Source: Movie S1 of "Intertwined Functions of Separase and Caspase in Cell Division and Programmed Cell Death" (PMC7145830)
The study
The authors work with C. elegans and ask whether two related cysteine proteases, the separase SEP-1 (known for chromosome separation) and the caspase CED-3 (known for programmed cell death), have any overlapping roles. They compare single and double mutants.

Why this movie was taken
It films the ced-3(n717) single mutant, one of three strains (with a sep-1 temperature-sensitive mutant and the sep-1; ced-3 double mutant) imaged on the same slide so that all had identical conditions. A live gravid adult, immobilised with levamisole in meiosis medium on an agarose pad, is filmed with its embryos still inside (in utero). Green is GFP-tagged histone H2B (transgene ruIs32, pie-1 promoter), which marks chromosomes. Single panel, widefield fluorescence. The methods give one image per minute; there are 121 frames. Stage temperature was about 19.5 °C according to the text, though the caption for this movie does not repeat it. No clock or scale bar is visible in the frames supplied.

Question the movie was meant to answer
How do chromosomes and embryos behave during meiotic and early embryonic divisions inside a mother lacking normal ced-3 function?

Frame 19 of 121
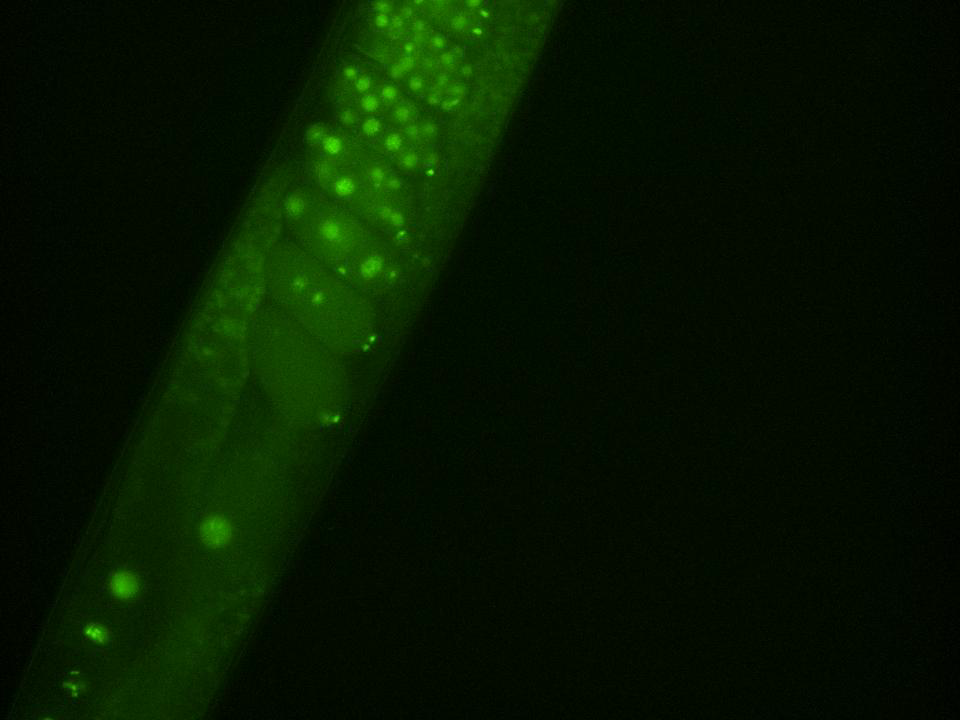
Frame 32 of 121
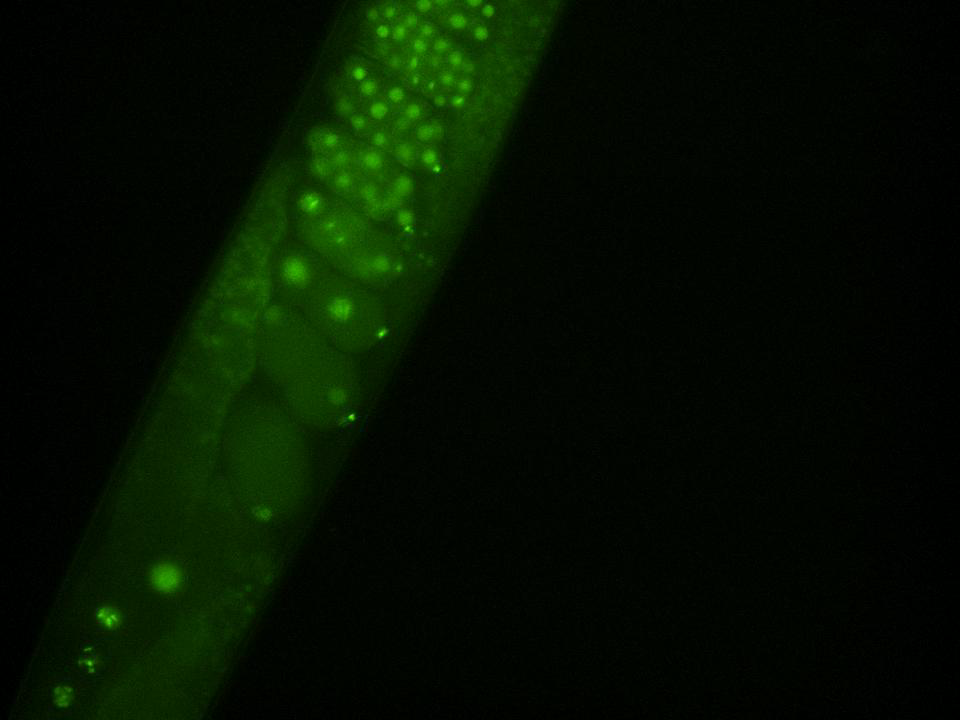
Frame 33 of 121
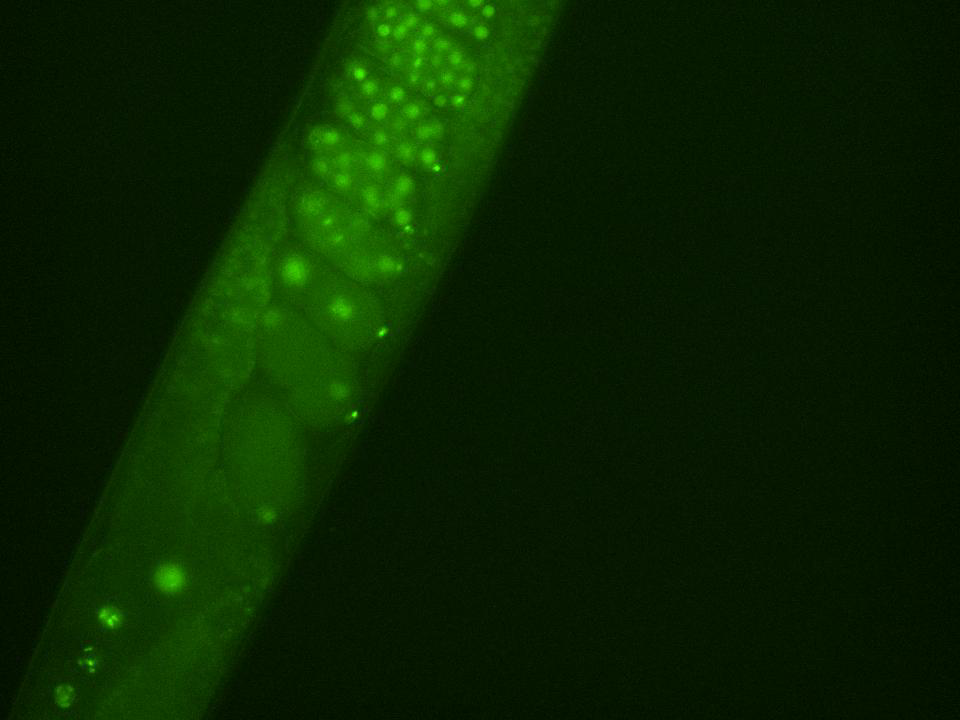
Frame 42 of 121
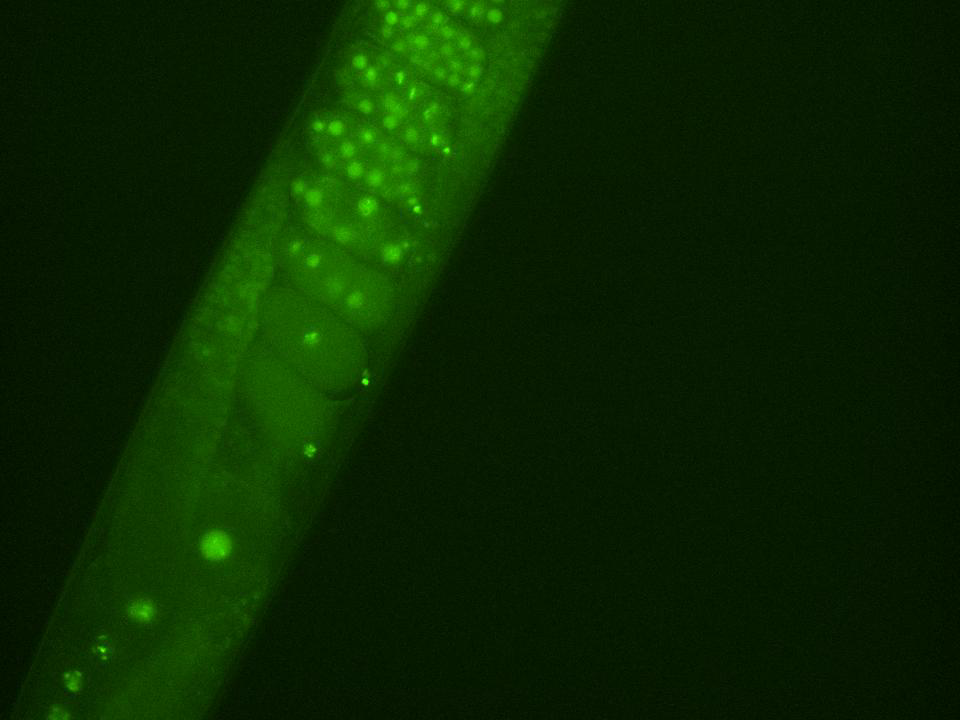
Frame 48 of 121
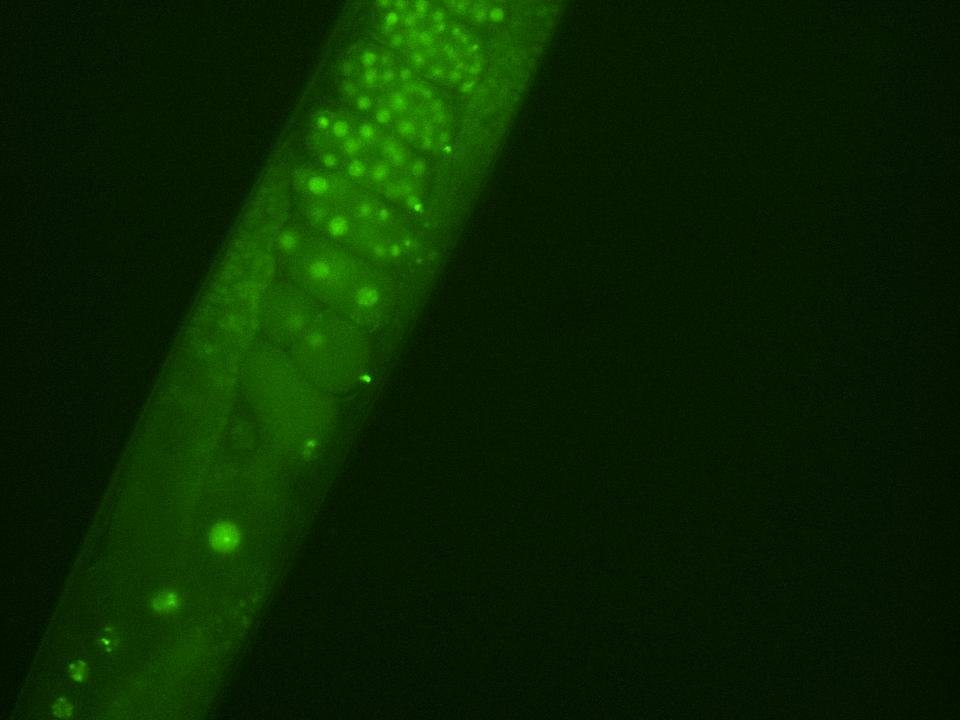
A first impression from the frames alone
One of two anterior polar bodies leaves the edge as AB divides, and a compact chromatin dot then appears beside the AB daughters. Seen: in all three embryos that can be followed, two chromatin dots mark the anterior edge before AB divides and one is lost in or near the minute of AB anaphase. A dot then lies beside the AB daughter nuclei and neither splits nor joins their chromosomes, for example at frames 66–69 and through 76–86. Known: the first polar body is held in the eggshell, while the second touches the embryo and can be engulfed. Inference: the repeat timing suggests that AB's cortical flow or furrow carries the second polar body inward, and that this does not need normal CED-3. It could be mistaken for a lagging chromosome in a separase/caspase study.

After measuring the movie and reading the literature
Second polar body moves inward as AB divides
In four early worm embryos (three lacking normal caspase CED-3, one separase mutant) a tiny packet of discarded egg chromosomes left or disappeared from the front edge as the front cell divided, and a similar dot then lay beside that cell's daughter nuclei, as expected if the known engulfment of the second polar body goes ahead in these mutants.

What could not be tested comes first. These files have no membrane label, z-stack, flow marker or matched wild type. Engulfment, the force that moves the dot and any subtle role for CED-3 are therefore open.

A worm egg discards surplus chromosomes in two polar bodies at its front end. The first is held in the eggshell; the second lies inside the permeability barrier. The reader saw one of the two front dots vanish as the front cell, AB, divided, and a dot appear beside AB's daughters.

The pixels support this in all three embryos of the ced-3 movie. The losses fall at frames 7/8, 62/63 and 99/100, and a compact dot lies by the AB daughters from frames 12, 66-68 and 102. Brightness steps fall at other frames. The evidence is uneven. None of the three paths is free of gaps. In embryo B the second edge dot is dim and resolved in only 4 of 18 frames before anaphase, against 0 of 27 after. In embryo C the dot ends at the side of the embryo, which does not suit engulfment by that time.

The sep-1 movie supplies one followed path. Between frames 24 and 28 a dot travels round the outside of AB and in at the midline between the daughters, 8-13 pixels per minute. The preceding 24-pixel jump is less secure, since only one edge dot is ever visible there. AB's chromosomes are already two separate plates while the dot is outside the cell, so it is not a lagging chromosome in this embryo. A second sep-1 embryo loses its dot at the same stage, but it is not seen again. The double-mutant movies are unreadable.

The best explanation is the second polar body on its way to being engulfed. Published work with normal ced-3 and sep-1 reports uptake by AB cells about five minutes after the four-cell stage and H2B tracking of the body. Here the move is seen in three ced-3 embryos from one mother and one sep-1 embryo, so neither single mutation prevents it. Speeds of roughly 3-6 µm/min, on an inferred scale, are near AB cortical flow, 7 µm/min. That does not establish flow as the cause.

All four figures and the supplement text were read; none mentions it. What is left as new is narrow: the move at AB anaphase in these two mutants. The primary 2018 paper on polar-body clearance was not opened and may already show it. Practical value: a dot beside AB daughters need not be a segregation error.

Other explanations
1. Lagging or lost AB chromosome: in S2-E1 the dot is outside AB while two anaphase plates are separate. In the three S1 embryos this is excluded only indirectly, by the matching loss of an edge dot. About 4%.
2. Focus change plus an unrelated dot (neighbour's polar body): S1 paths have gaps and S2's 23-to-24 jump is insecure; against, loss coincides with AB anaphase in 5 of 5 embryos and S2 frames 24-29 are followed. About 6%.
3. Capture and pulling by an AB daughter instead of passive transport: same dot, different mover; not excluded, about 40% as main mover.
4. Effect specific to ced-3 loss: 1 sep-1 embryo does it and uptake is published in embryos not mutant for ced-3; no matched wild type here. About 3%.

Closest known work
NEAREST OPENED: PMC11581207 (Kolli 2024, passages read): AB blastomeres normally engulf the second polar body, 5±2 min after the 4-cell stage (n=11 controls); some enter before the 3-cell stage; polar bodies fragment DNA independent of apoptotic regulators. Same: body, cells, timing. Differs: scores engulfment with a membrane marker, not the preceding move; not ced-3 or sep-1.
PMC6677802 (Beer 2019, passages read): H2B-labelled second polar body beside AB at two cells, engulfed and tracked later. Same label and event; no tie to AB anaphase in passages read.
PMC7394549 (Pimpale 2020, passages read): AB cortical flow 7 µm/min; no polar-body transport in passages read.
PMC5603424 (passages read): permeability barrier encloses second polar body. PMC5087666 (passages read): AB midbody uptake, analogous.
NOT OPENED: Fazeli 2018, Cell Reports, the primary paper on this clearance; it may already show the move.
LEFT AS NEW: only the move seen at AB anaphase in ced-3(n717) and sep-1(e2406) embryos.

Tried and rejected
Brightness steps as cause (other frames). Bleaching or whole-field focus loss (neighbouring dot persists). Lagging AB chromosome (S2-E1). S3/S4 as double-mutant tests (unreadable). Withdrawn from my first version: that the S2 path is gap-free from frame 23, and that S1-B clearly shows two dots until anaphase (only 4 of 18 frames).

